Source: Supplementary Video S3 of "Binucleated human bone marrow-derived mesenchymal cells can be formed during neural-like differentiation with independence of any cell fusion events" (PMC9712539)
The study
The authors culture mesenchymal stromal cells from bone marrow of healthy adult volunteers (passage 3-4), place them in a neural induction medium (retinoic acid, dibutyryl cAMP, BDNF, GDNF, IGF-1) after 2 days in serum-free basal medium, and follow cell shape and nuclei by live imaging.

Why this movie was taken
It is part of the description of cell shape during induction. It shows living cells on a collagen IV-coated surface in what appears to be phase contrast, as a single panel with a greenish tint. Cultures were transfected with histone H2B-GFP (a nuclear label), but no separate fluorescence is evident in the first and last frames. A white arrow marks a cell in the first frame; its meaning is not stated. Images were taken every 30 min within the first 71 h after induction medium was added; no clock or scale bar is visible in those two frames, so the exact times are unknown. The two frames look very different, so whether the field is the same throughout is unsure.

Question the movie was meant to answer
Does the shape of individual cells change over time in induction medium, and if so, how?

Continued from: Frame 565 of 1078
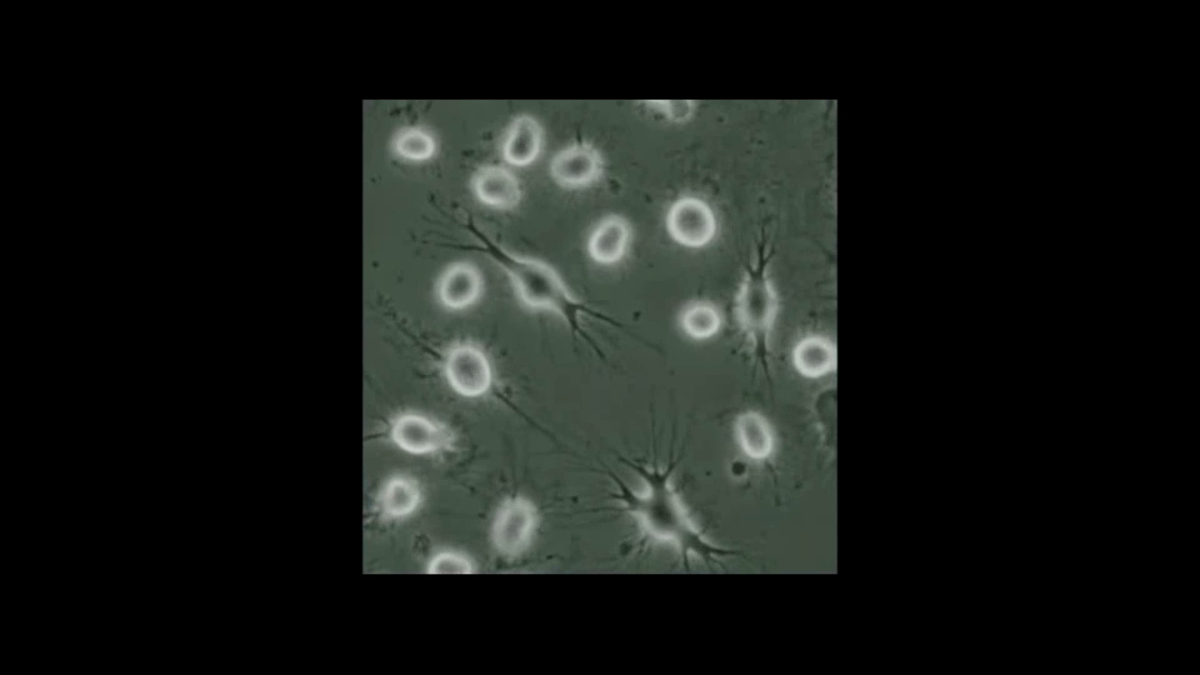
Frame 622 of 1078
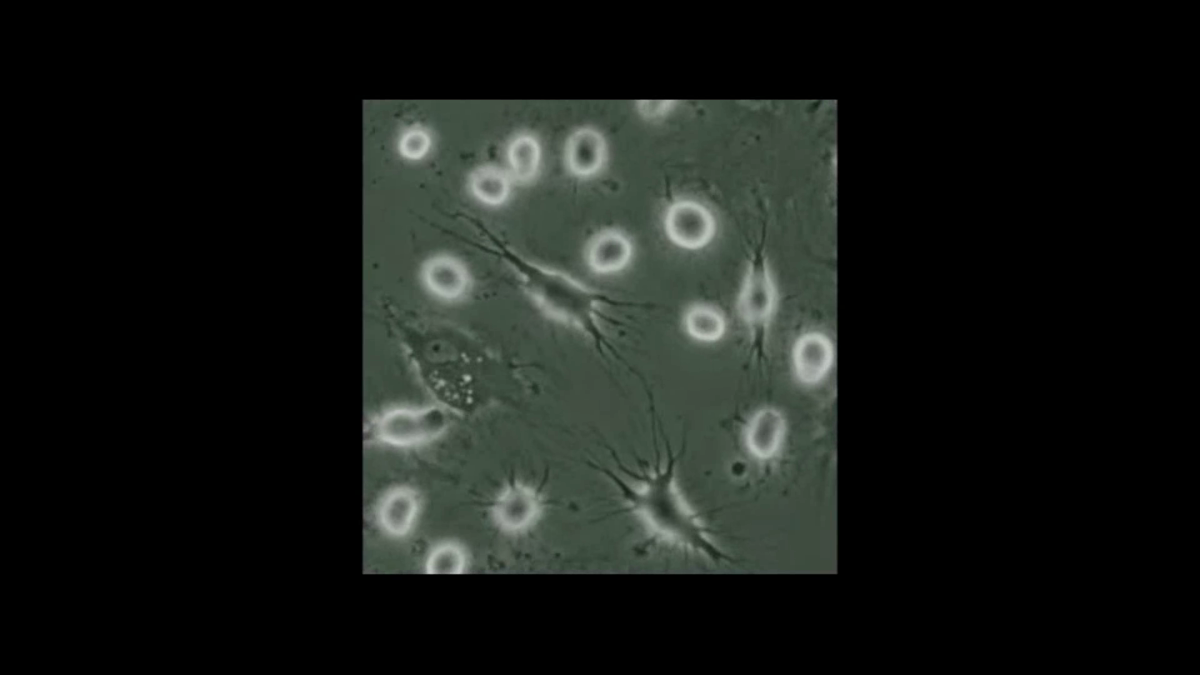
A fully rounded cell now returns to a flat, spread form, the clearest evidence so far that rounding is reversible. The left-edge ball first loosens its outline at one side, then flattens quickly while its long process fades, and its margin keeps widening more slowly. As it thins, its halo mostly disappears and a nucleus with a dark nucleolus and bright granules (probably lipid droplets or vesicles) come into view. Renewed adhesion and actin-driven spreading could do this as cortical tension falls. Lysis can also flatten a cell, but the defined nucleus and continued widening argue against it.

Its neighbour pushes out a rounded lobe that comes to touch the spread cell, probably a large bleb or sheet. The left-of-centre spindle broadens, and one lower branch lengthens until it appears to meet an upper arm of the multipolar cell; this shows contact at most, not a synapse. The multipolar cell simplifies its lower arm to a single taper, while the former star-shaped cell gains longer radiating spikes but stays round.

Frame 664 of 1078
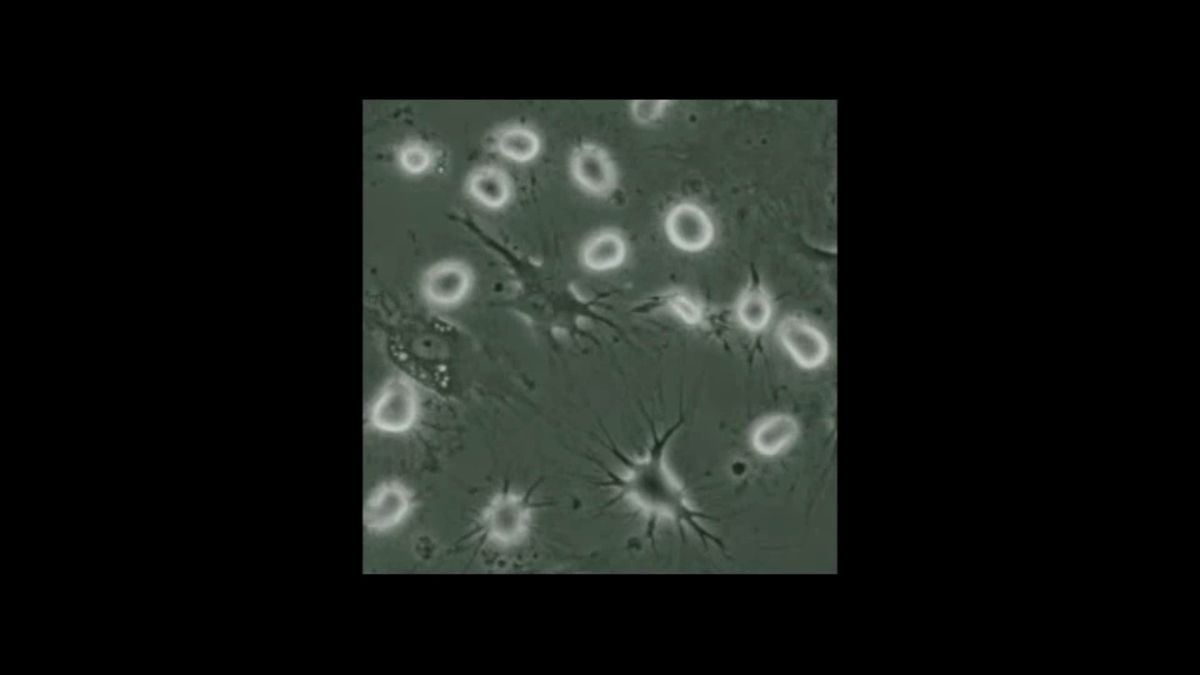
A second compact cell now flattens, this time straight from an elongated form. The left-of-centre spindle first loses the long branch that met the multipolar cell, so that contact was temporary, then puts up a short side process. Its body next sinks abruptly, most of its halo vanishing while bright concave notches remain between persisting arms. Falling cortical tension with renewed adhesion would fit; lysis remains possible until the cell is followed further. The left-edge cell that spread earlier stays flat, with an intact nucleus and shifting granules, which supports living re-spreading there.

The small round cell beside the right-hand spindle sprouts fine spikes, then quickly becomes a narrow body with branched processes at both poles, another route out of rounding. The right-hand spindle instead shortens and rounds, and the left-edge neighbour withdraws its lobe. The multipolar cell's lower taper forks again. A round cell at the lower edge becomes irregular, then broad and blurred, and disappears, probably by detachment or death.

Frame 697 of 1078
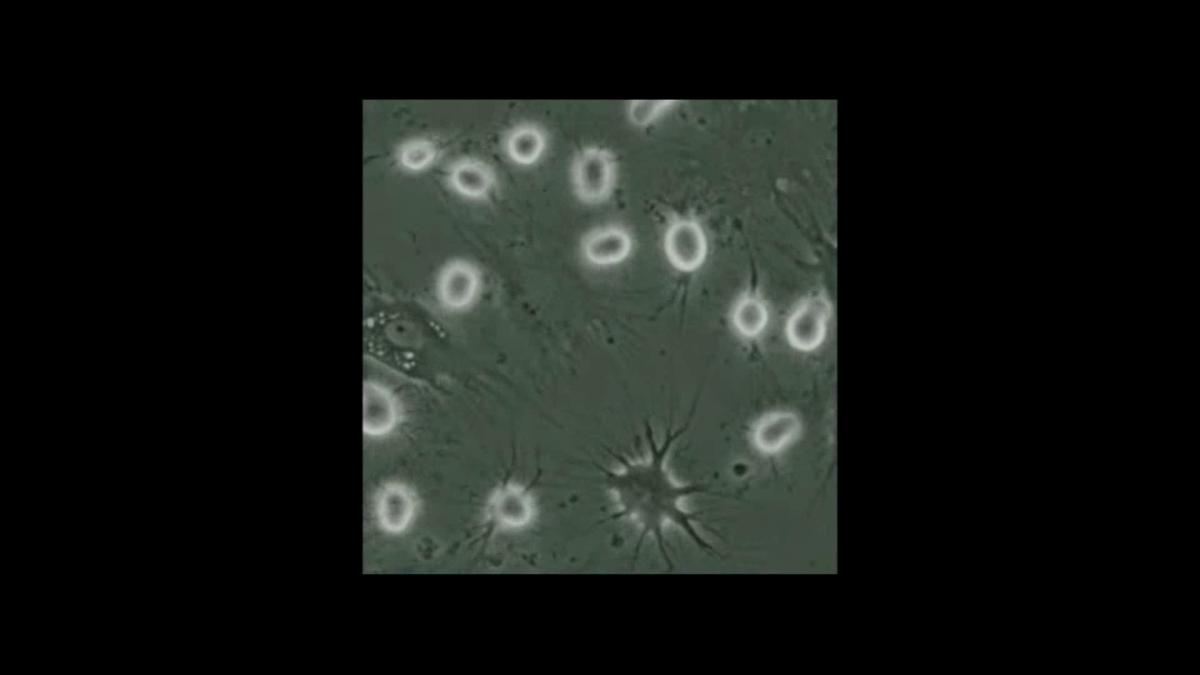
Flattening is now the main change, as a third compact cell, the lower-right multipolar one, gives up its height late in the interval. Its body turns dark and broad as the halo shrinks to bright notches between arms that stay put. Adhesions at those arms probably hold the cell while cortical tension falls and cytoplasm spreads between them. The left-of-centre spindle goes further, losing its arms until only a faint texture and dark spots, possibly nucleoli, remain; extreme spreading or lysis would fit. The left-edge spread cell keeps its nucleus and granules while shifting sideways, so it is alive.

Other cells rebuild processes without flattening. The most telling is the arrowed cell, the ball above the right-hand spindle, which has stayed compact for about 40 h: it elongates and grows branched fibres at its lower pole, then a brush at the upper, so a long-rounded cell can still polarise. The right-hand spindle, now almost round, quickly fills a long upper process that then thins and beads. Its small bipolar neighbour becomes broad and granular and disappears quickly, by detachment, lysis or abrupt spreading.

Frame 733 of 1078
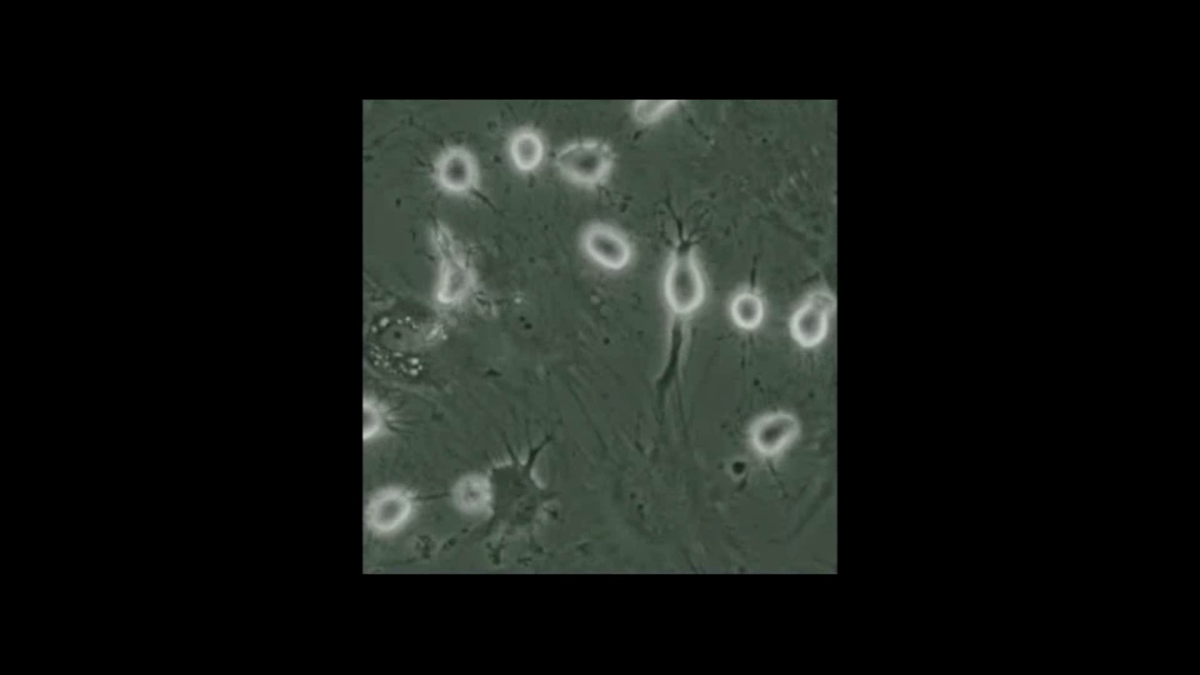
The arrowed cell, above the right-hand spindle, now turns polarity into movement. Its fine lower branches give way to one thick process, which briefly swells at a fork and seems to meet the last upper arm of the flattening multipolar cell; late on, the body moves a little over half a body-length along it in about 1.5 h while the upper pole trails a stalk with curling branches. Traction through the process or contraction behind the body could cause this. It resembles body translocation in migrating neurons: the nucleus is not visible here, but H2B-GFP in a companion movie of this field shows it travelling with the body, on its lower side.

Flattening spreads to another cell. The multipolar cell loses arm after arm until only faint texture remains, by extreme spreading or lysis. The former star-shaped cell gains a round body at its side, then sinks flat late while keeping two upper arms, so it can spread again. The new body may be a large bleb, an arriving cell or a division product; no division is seen.

The smooth ball above the spread left-edge cell shrinks, then turns ruffled and irregular, consistent with blebbing, possibly early death. The smallest upper-left cell disappears quickly, its fate unclear. The spread cell keeps its nucleus and granules.

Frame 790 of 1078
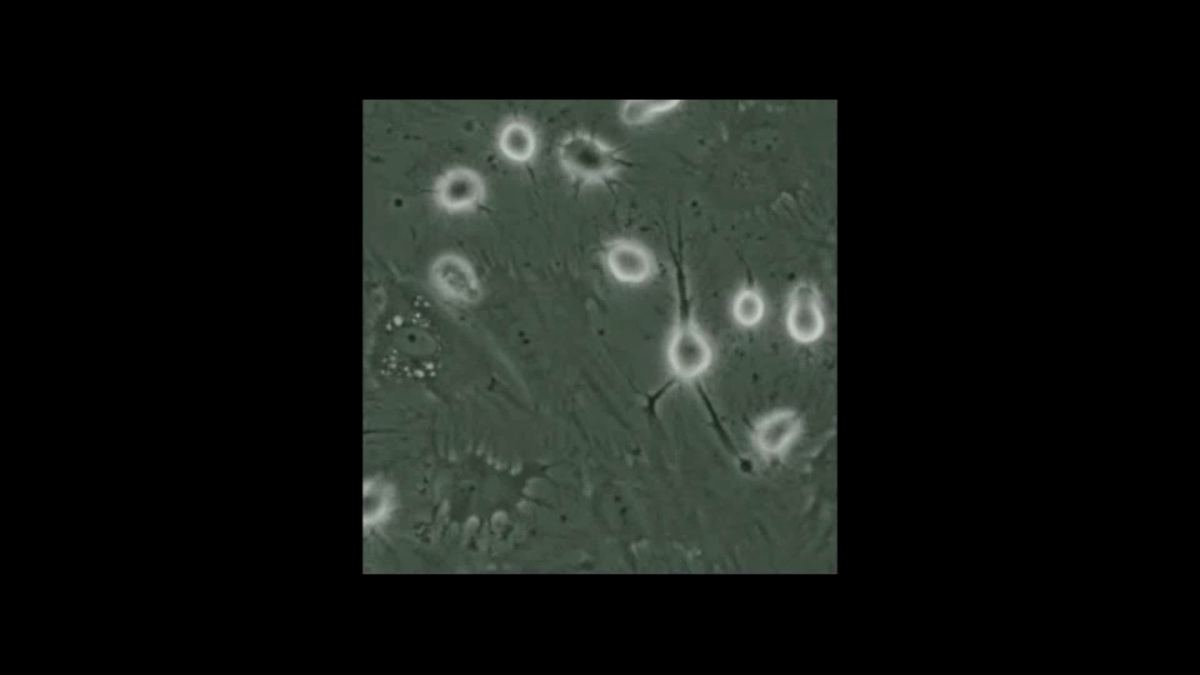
The arrowed cell, now migrating, steers its body by branching ahead of it. Its leading process forks, and the split works back toward the body until two separate branches remain; the body hardly moves meanwhile, then drops quickly to the fork, drawing the upper pole into a long trailing process. One branch reaches the small dark body beside the lower-right round cell. Pause, then jump, suggests tension building against anchored branches or contraction behind the body; migrating neurons move similarly, but that does not show neural identity.

The former star-shaped cell loses its side body early and widens into a sheet with a scalloped rim, so it is spreading while some adhesions still pin its margin. The lower-left ball extends a thick arm to that cell's edge, then withdraws it. A left-edge cell also flattens.

The ruffled cell above the granular spread cell broadens, then gathers into a granular oval that hardly moves or changes outline, whereas living round cells nearby keep shifting. This strengthens the early death I suggested, although the cell stays attached.

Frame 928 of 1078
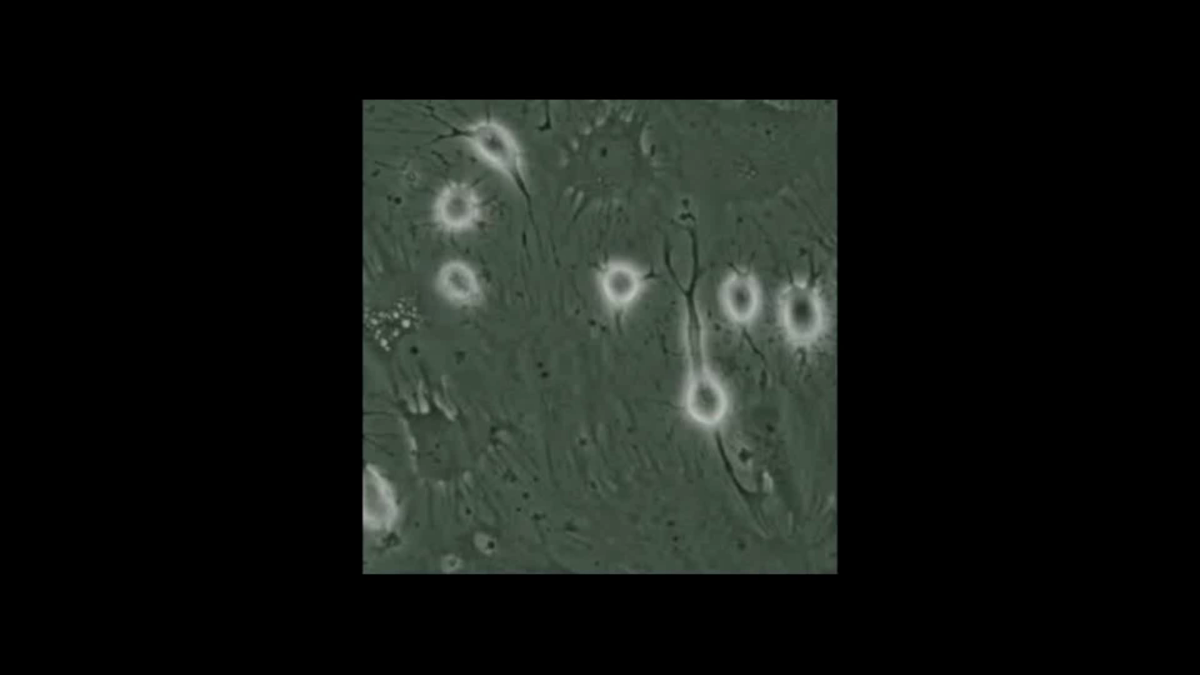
The migrating cell now shuttles its body rather than advancing steadily: it first backs up into its trailing process while the lower branches thin and merge into a forked stalk, drops quickly past that fork, slips partly back, then descends again. One lower process remains, and the upper one becomes a thick trunk forked at its far end. Opposing pulls from anchored poles, or alternating cortical contractions, could drive this. It qualifies my pause-and-jump comparison with migrating neurons, because jumps can reverse.

The spiky upper cell and the lower-right round cell flatten as scalloped sheets, the latter through a brief star shape. The left-edge ball also sinks almost flat, but a bright, compact cell is back there soon after. If it is the same cell, flattening is reversible too, which argues against lysis there.

The upper-left ball turns bipolar, with a branched upper pole and a long lower taper, and stays so. The ball left of the migrating cell grows a lower process, then largely withdraws it. The granular oval keeps its outline, its inner pattern and almost its position for the whole 8 h, so it is most likely a dead cell.

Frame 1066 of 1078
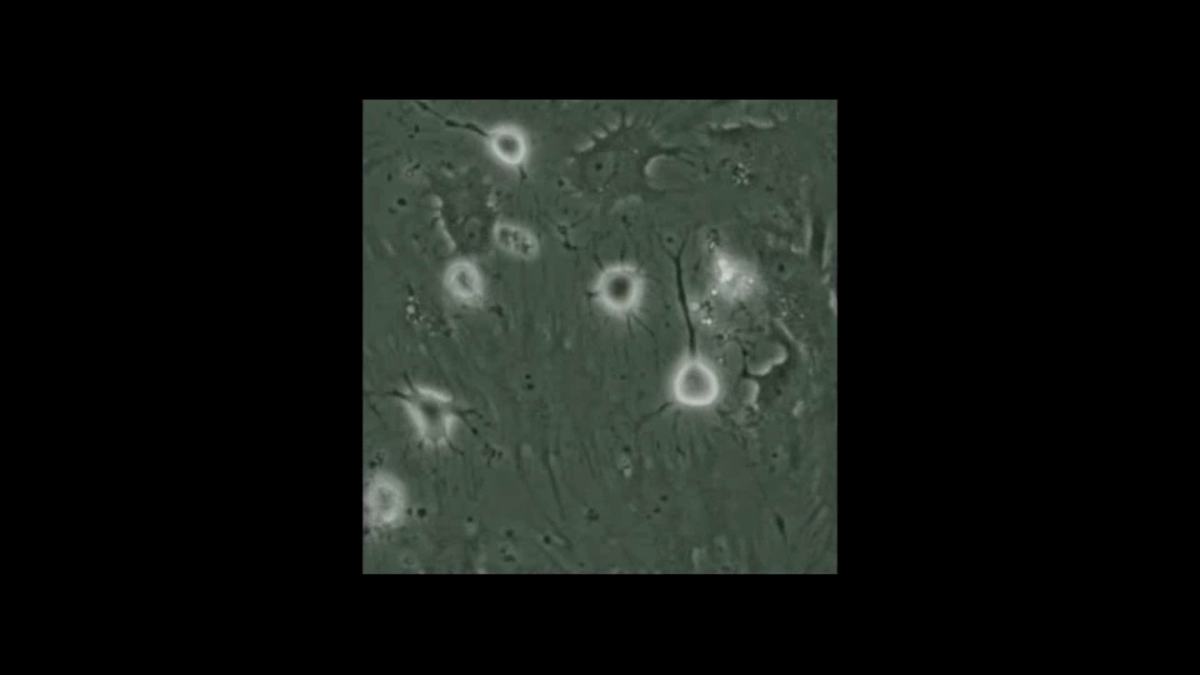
The migrating cell becomes nearly unipolar. Its body climbs until the upper fork sits almost on it, then descends as the two upper branches resolve into one slender process. Its long lower process collapses into short branches and then a few spikes, so losing the lower anchor does not send the body back up. The upper-left bipolar cell also drops its lower taper, which ends the stability I noted.

The round cell to the migrating cell's right probably dies: soon after its outline was smooth, it becomes a granular mass, its lower process breaks into specks, and its contents spread as bright, blurred debris. That differs from its right-hand neighbour, which flattens early, showing a nucleus.

Spreading and contraction continue elsewhere. The spiky upper-left cell wavers between ring and star before flattening around a visible nucleus; at the very end a second, smaller granular body appears beside it within half an hour, probably a dead cell or fragment that drifted in. The lower-left scalloped cell contracts, relaxes and ends as a compact star, so flattening is reversible. The lower-right sheet retracts with bulging lobes, possibly blebs. At the lower-left edge, a compact cell briefly looks two-lobed, then blurs; division, blebbing and death remain possible.

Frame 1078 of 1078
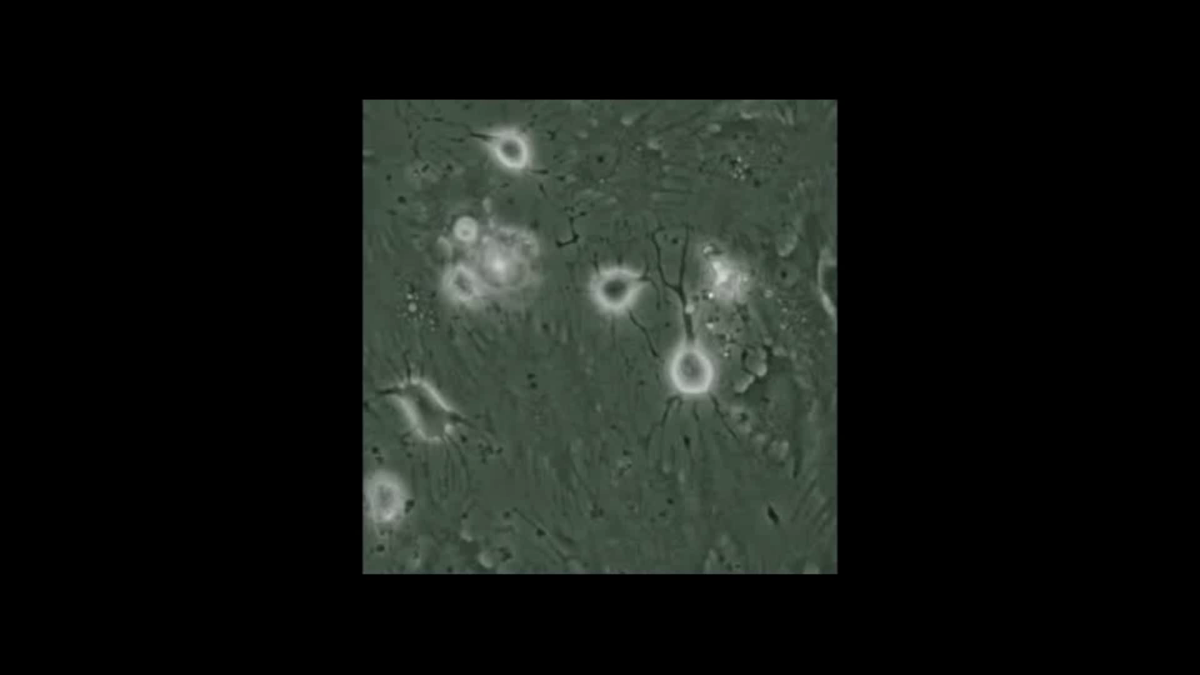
The culture ends still remodelling, so none of these neuron-like shapes has become a settled endpoint. The migrating cell was unipolar only briefly: its upper process shortens and forks again near the body, while several fine processes fan from the lower pole as the body edges up. New tip growth or refilled retraction fibres could make that fan. The round cell to its left becomes a teardrop with firmer right and lower processes.

Tension keeps falling elsewhere: the scalloped top cell flattens further, keeping its nucleus, and the lower-left star relaxes and broadens again.

The old granular oval at upper left stays in place. Beside it, the newly arrived granular body gives way abruptly to a large, blurred, raised mass with a small round body nearby, and the flat cell's nucleus there is no longer visible. Drifting dead cells coming to rest over the flat cell would fit, because the mass lies out of focus; death with blebbing or strong contraction of the flat cell is also possible.

So individual cells change shape repeatedly, asynchronously and often reversibly; this movie does not show neural identity.

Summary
Cell shape here appears to reflect a shifting balance between adhesion to collagen, cortical tension and process growth. dbcAMP may tip it by weakening stress fibres and adhesions (rapid neuron-like shapes of rat marrow cells have been put down to actin breakdown, PMC2655300); the movie shows neither molecules nor an untreated control. It holds 130 distinct images, each shown for about eight frames; at 30 min apart they span about 64.5 h. Hours below count from frame 1, and changes called quick took 30 min or less, so their course is unseen.

By frame 40 (2.5 h), flat cells were gathering into tall bodies, their anchored strands becoming arms. By frame 148 (9 h), most had contracted into balls, spindles or stars. Until about frame 590 (35 h), processes grew, branched, merged and withdrew, and the lower-left star repeatedly flattened and recontracted until it balled up near frame 473 (28 h). From about frame 589 (35 h), compact cells flattened, some around visible nuclei; others faded, so lysis remains possible. The arrowed cell stayed compact for about 41 h, with passing lobes, then grew processes and from about frame 715 (43 h) moved its body along them. Some cells detached or probably died. At frame 1078 the survivors were still remodelling.

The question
Yes. Individual cells change shape repeatedly, out of step with one another and often reversibly. The movie answers this clearly for shape, and only partly for how. The arrowed cell, followed throughout, gives the best single history: it rounds by frame 7, stays compact, polarises from about frame 689, and passes through bipolar, forked and nearly unipolar forms by frame 1078. Early contraction shows in frames 1–148. Process growth from a rounded cell shows by frame 241; the tip advance by frame 97 may have refilled an old strand. Rounded-to-flat reversal is best seen in frames 581–622; the lower-left star's cycles up to frame 473 show change in both directions. Identity of other cells through some abrupt changes is uncertain. Without a control, the medium's role is not shown, nor is neural identity.

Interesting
1. Processes regrow along old tracks. Two cells rebuilt processes to remnant clumps (frames 247–349 and 433). Residual membrane tethers may refill, or adhesive trails may guide new tips. I am fairly sure of the reuse, unsure of the mechanism. Membrane and actin labelling, with laser cutting of the strand, would separate them.

2. The arrowed cell first moves its nucleus, then its whole body. While round it bulged single lobes (about frames 200–450); H2B-GFP in Supplementary Video S14, the same field, puts the nucleus in the lobe. The lobes had ceased before processes grew. The body then paused, jumped to a fork and sometimes slipped back (frames 733–928), and the nucleus travelled with it. Tug-of-war between anchored processes or alternating cortical contraction could drive this. The movement is clear, but it is one cell. Traction force microscopy, blebbistatin and cutting one process would test the force source.

3. Contraction dominates early and flattening late. Bright-haloed, compact area rose from about 7.5% of the field to a plateau near 15% (10–37 h), fell below 9% by 45 h and ended near 6%. Cells may adapt to cAMP, the drug may run down, or matrix and adhesions may rebuild. I am fairly sure of the trend, less of its cause, because some faded cells may have lysed and some were lost. A cAMP sensor, fresh dbcAMP, a no-dbcAMP control and a viability dye would test this.

